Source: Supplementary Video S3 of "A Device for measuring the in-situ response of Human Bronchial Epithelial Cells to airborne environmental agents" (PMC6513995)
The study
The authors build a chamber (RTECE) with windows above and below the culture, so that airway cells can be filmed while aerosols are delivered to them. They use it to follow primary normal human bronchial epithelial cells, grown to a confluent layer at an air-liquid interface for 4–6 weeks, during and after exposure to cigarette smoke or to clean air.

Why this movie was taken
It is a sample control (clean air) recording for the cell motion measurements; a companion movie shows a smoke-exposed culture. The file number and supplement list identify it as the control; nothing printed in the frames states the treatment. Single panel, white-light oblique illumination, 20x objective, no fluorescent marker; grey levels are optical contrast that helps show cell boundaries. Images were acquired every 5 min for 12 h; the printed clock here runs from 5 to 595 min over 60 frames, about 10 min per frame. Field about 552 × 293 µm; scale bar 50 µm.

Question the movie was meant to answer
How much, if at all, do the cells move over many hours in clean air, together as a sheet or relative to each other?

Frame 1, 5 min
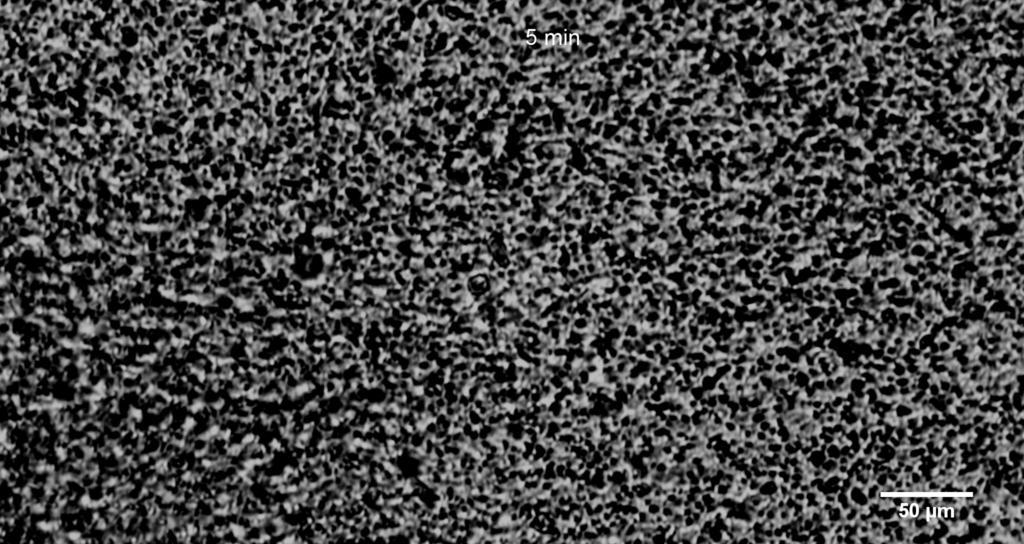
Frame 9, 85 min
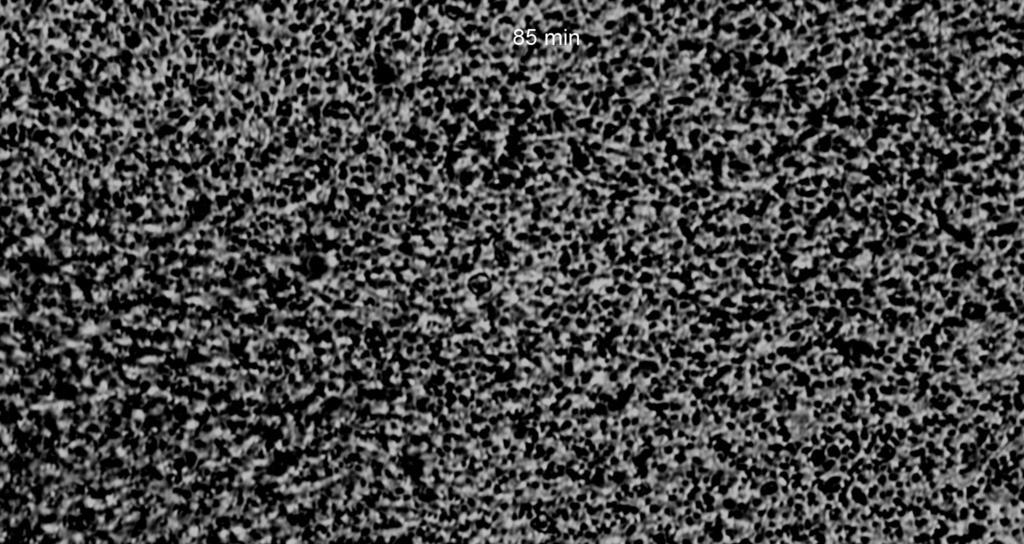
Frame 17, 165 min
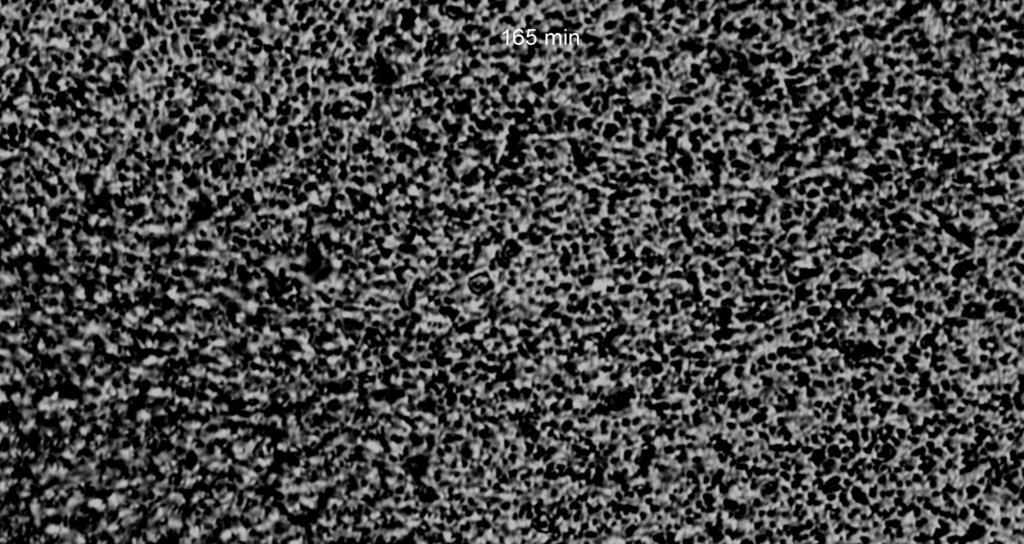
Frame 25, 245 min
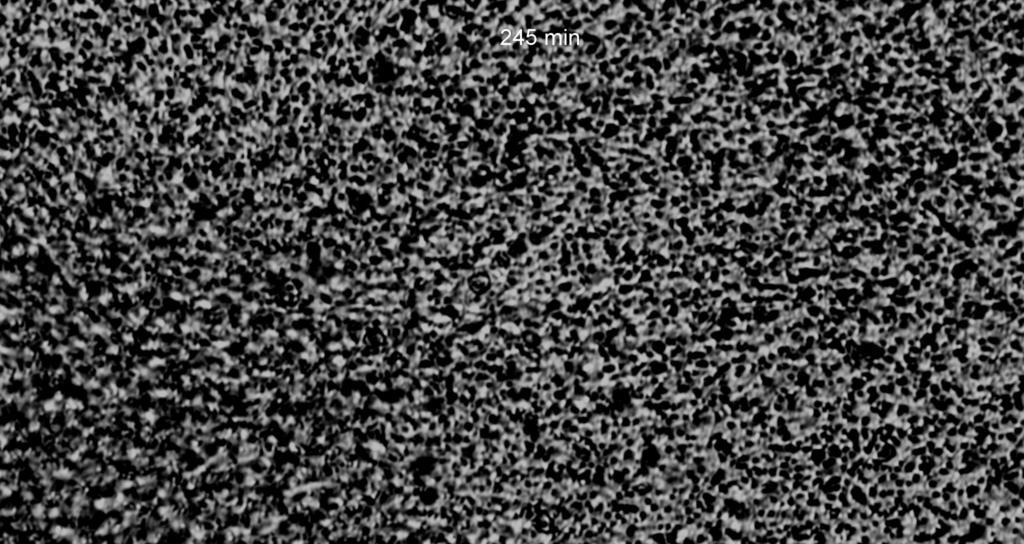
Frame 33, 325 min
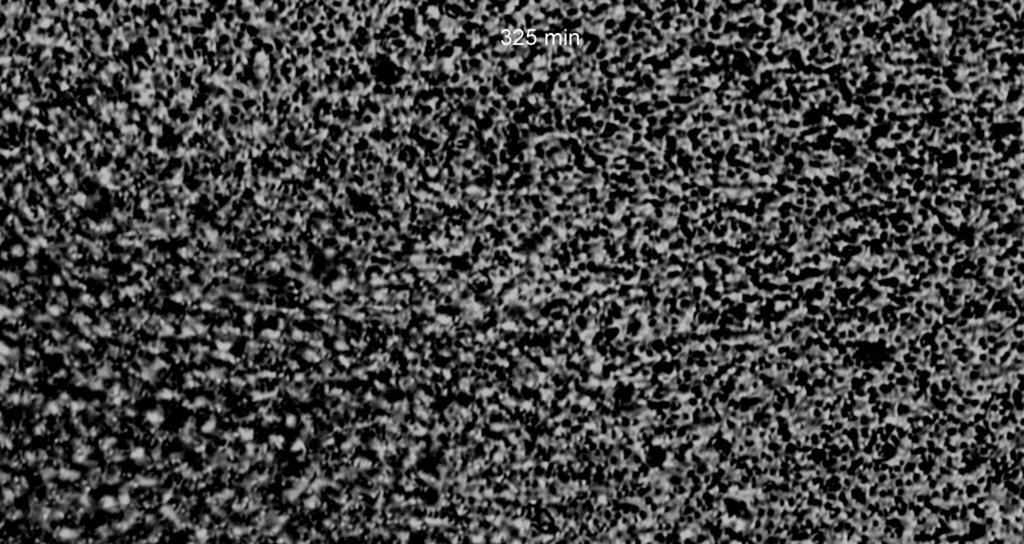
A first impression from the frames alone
Two patches far apart creep in the same direction at nearly the same pace, past fixed landmarks between them. The notes measure about 22 µm and about 19 µm of rightward travel for patches separated by more than half the field width, while the central ring-like body stays fixed. Independent wandering cells would not be expected to match in direction and distance. Inference: both may ride in one coherent layer, such as a mucus gel sheared by cilia or airflow or a sliding cell layer, seen together with a still layer. The left patch changes shape, so its match is less secure. Oblique illumination combined with slow vertical motion could also give a shared direction.

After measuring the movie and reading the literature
"Still" airway culture hides a slowly creeping layer
In the one clean-air control movie supplied, a whole layer of material, possibly the airway cells, slides one way at about 2 micrometres an hour over a fixed dotted background, and a simple frame-to-frame motion analysis reads only about a quarter of that speed.

Two limits come first. The reader said unrelated speed fluctuations in the two patches would refute a shared layer. They are unrelated (r about 0, n=11), so rigid coupling is not supported. And no test here identifies the moving layer: there is no label, z-stack or second control.

The observation itself holds. Two of two patches move right, about 21 and 19 µm in 590 minutes, while a fixed blob moves about 1.5 µm. The ring stays put by eye.

The patches are the most visible part of something larger. Four of four kymographs show straight stripes crossed by slanted ones, the signature of two transparent layers. With the fixed pattern subtracted, 174 of 180 overlapping tiles move right at a median 2.15 µm/h; on another grid 65 of 65 do, with a band reaching 3.9 µm/h. Displacement scales with interval beyond 80 minutes, 40 shuffles give no direction, and synthetic two-layer movies return the true speed. Shorter intervals under-read, and unsubtracted images show a separate moving peak in only 5-9 of 36 tiles. With the patches masked, their surroundings still move at 1.9 µm/h. The mean drift is therefore shared, but by a flowing, uneven layer.

The fixed pattern sits on the sample, and the cells grew on Transwell inserts. I infer a cell sheet creeping over a visible membrane (about 55%). Against this, the moving texture is about 5 µm and only slightly coarser than the fixed one, and no single cells were identified. A nearly stuck mucus gel, upper cells sliding on basal cells, or an optical effect of swelling remain possible. Both movies drift rightward, so airflow or another device cause is also open.

The smoke movie, one of one, shows two layers too, the moving one at 13-21 µm/h. The paper reports low control speed and no direction or second layer (Fig 8). My naive frame-to-frame reading is 0.6 µm/h, about a quarter of the layer's speed. Whether the published PIV shares that bias is unknown: one plotted control is already near 1.4 µm/h. The smoke effect survives, about ninefold in these two movies, against about twenty-fivefold by naive reading at different lags.

The nearest opened paper gives 0.13-0.23 µm/h for jammed bronchial controls and 1.8-4.1 µm/h after compression or radiation. What remains new is one nominally still control with field-wide creep at unjammed speed, partly hidden by a fixed layer. Imaging a bare membrane, a z-stack or labelled nuclei would decide.

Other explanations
(a) Nearly stuck mucus gel or debris creeping over still cells, about 25%. For: fits the fine texture and one direction; not excluded. Against: freely transported mucus would be far faster (established knowledge); no bead or mucus marker available.
(b) Upper cells sliding on still basal cells, about 10%. The fixed layer would be cellular. Not separable without depth.
(c) Differential height change (swelling, tilt) under oblique light, or another optical cause, about 10%. For: the left side defocuses and the contrast changes over time. Against: a plain focus change should displace both layers alike; the flow is curved. Illumination azimuth was not varied, so untested directly.
(d) Stage drift: rejected as main cause; blob moves 1.4-1.6 µm and fixed stripes persist.
(e) Two independently wandering patches on a still layer: rejected; surroundings move with patches masked, although their fluctuations are unrelated.
(f) Mean-subtraction artefact: rejected by lag scaling, 40 shuffles, synthetics and raw kymographs.
Airflow or device as driver is not excluded: both movies drift rightward.

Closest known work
Nearest: PMC10151827 (opened): jammed control bronchial layers 0.13-0.23 µm/h, compressed 1.77, irradiated 4.10. Same: differentiated bronchial cells at an air interface and collective migration at similar speeds. Different: there it needs a stimulus; here one unexposed control.
PMC6513995 (source, opened): same movie; low control speed plotted, no two-layer drift.
PMC7542457 (opened): controls essentially stationary, packs about 76 µm; movies registered first, which could remove uniform drift.
PMC7026004 (opened): control 0.79 µm RMS in 3 h versus 6.21 irradiated; 2.2 µm/h would be about 6.6 µm.
PMC12866692 (opened): EGF or amphiregulin drives flocking in bronchial cultures; no added ligand is described here.
PMC10834316 (opened): compares insert membranes; no motion bias in the passages read.
PMC6131553 (abstract only): long-range motion in confluent keratinocytes.
Left as new: a directed, field-wide creep in one nominally still control, together with a fixed layer that lowers simple PIV readings. Searches 25 and 32 found no paper on that bias, which is not proof of absence.

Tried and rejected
Whole-field registration mixes both layers and under-reads. The raw velocity stack was dominated by the fixed layer. The first PIV script failed. Naive lag-10 correlation locks on the fixed layer (0.23 µm/h). Matched patch speed fluctuations: not found. Fixed camera pattern: not supported. A texture difference was first taken as strong evidence for cells; on recheck it is slight. Residual lags of 1-5 frames under-read.

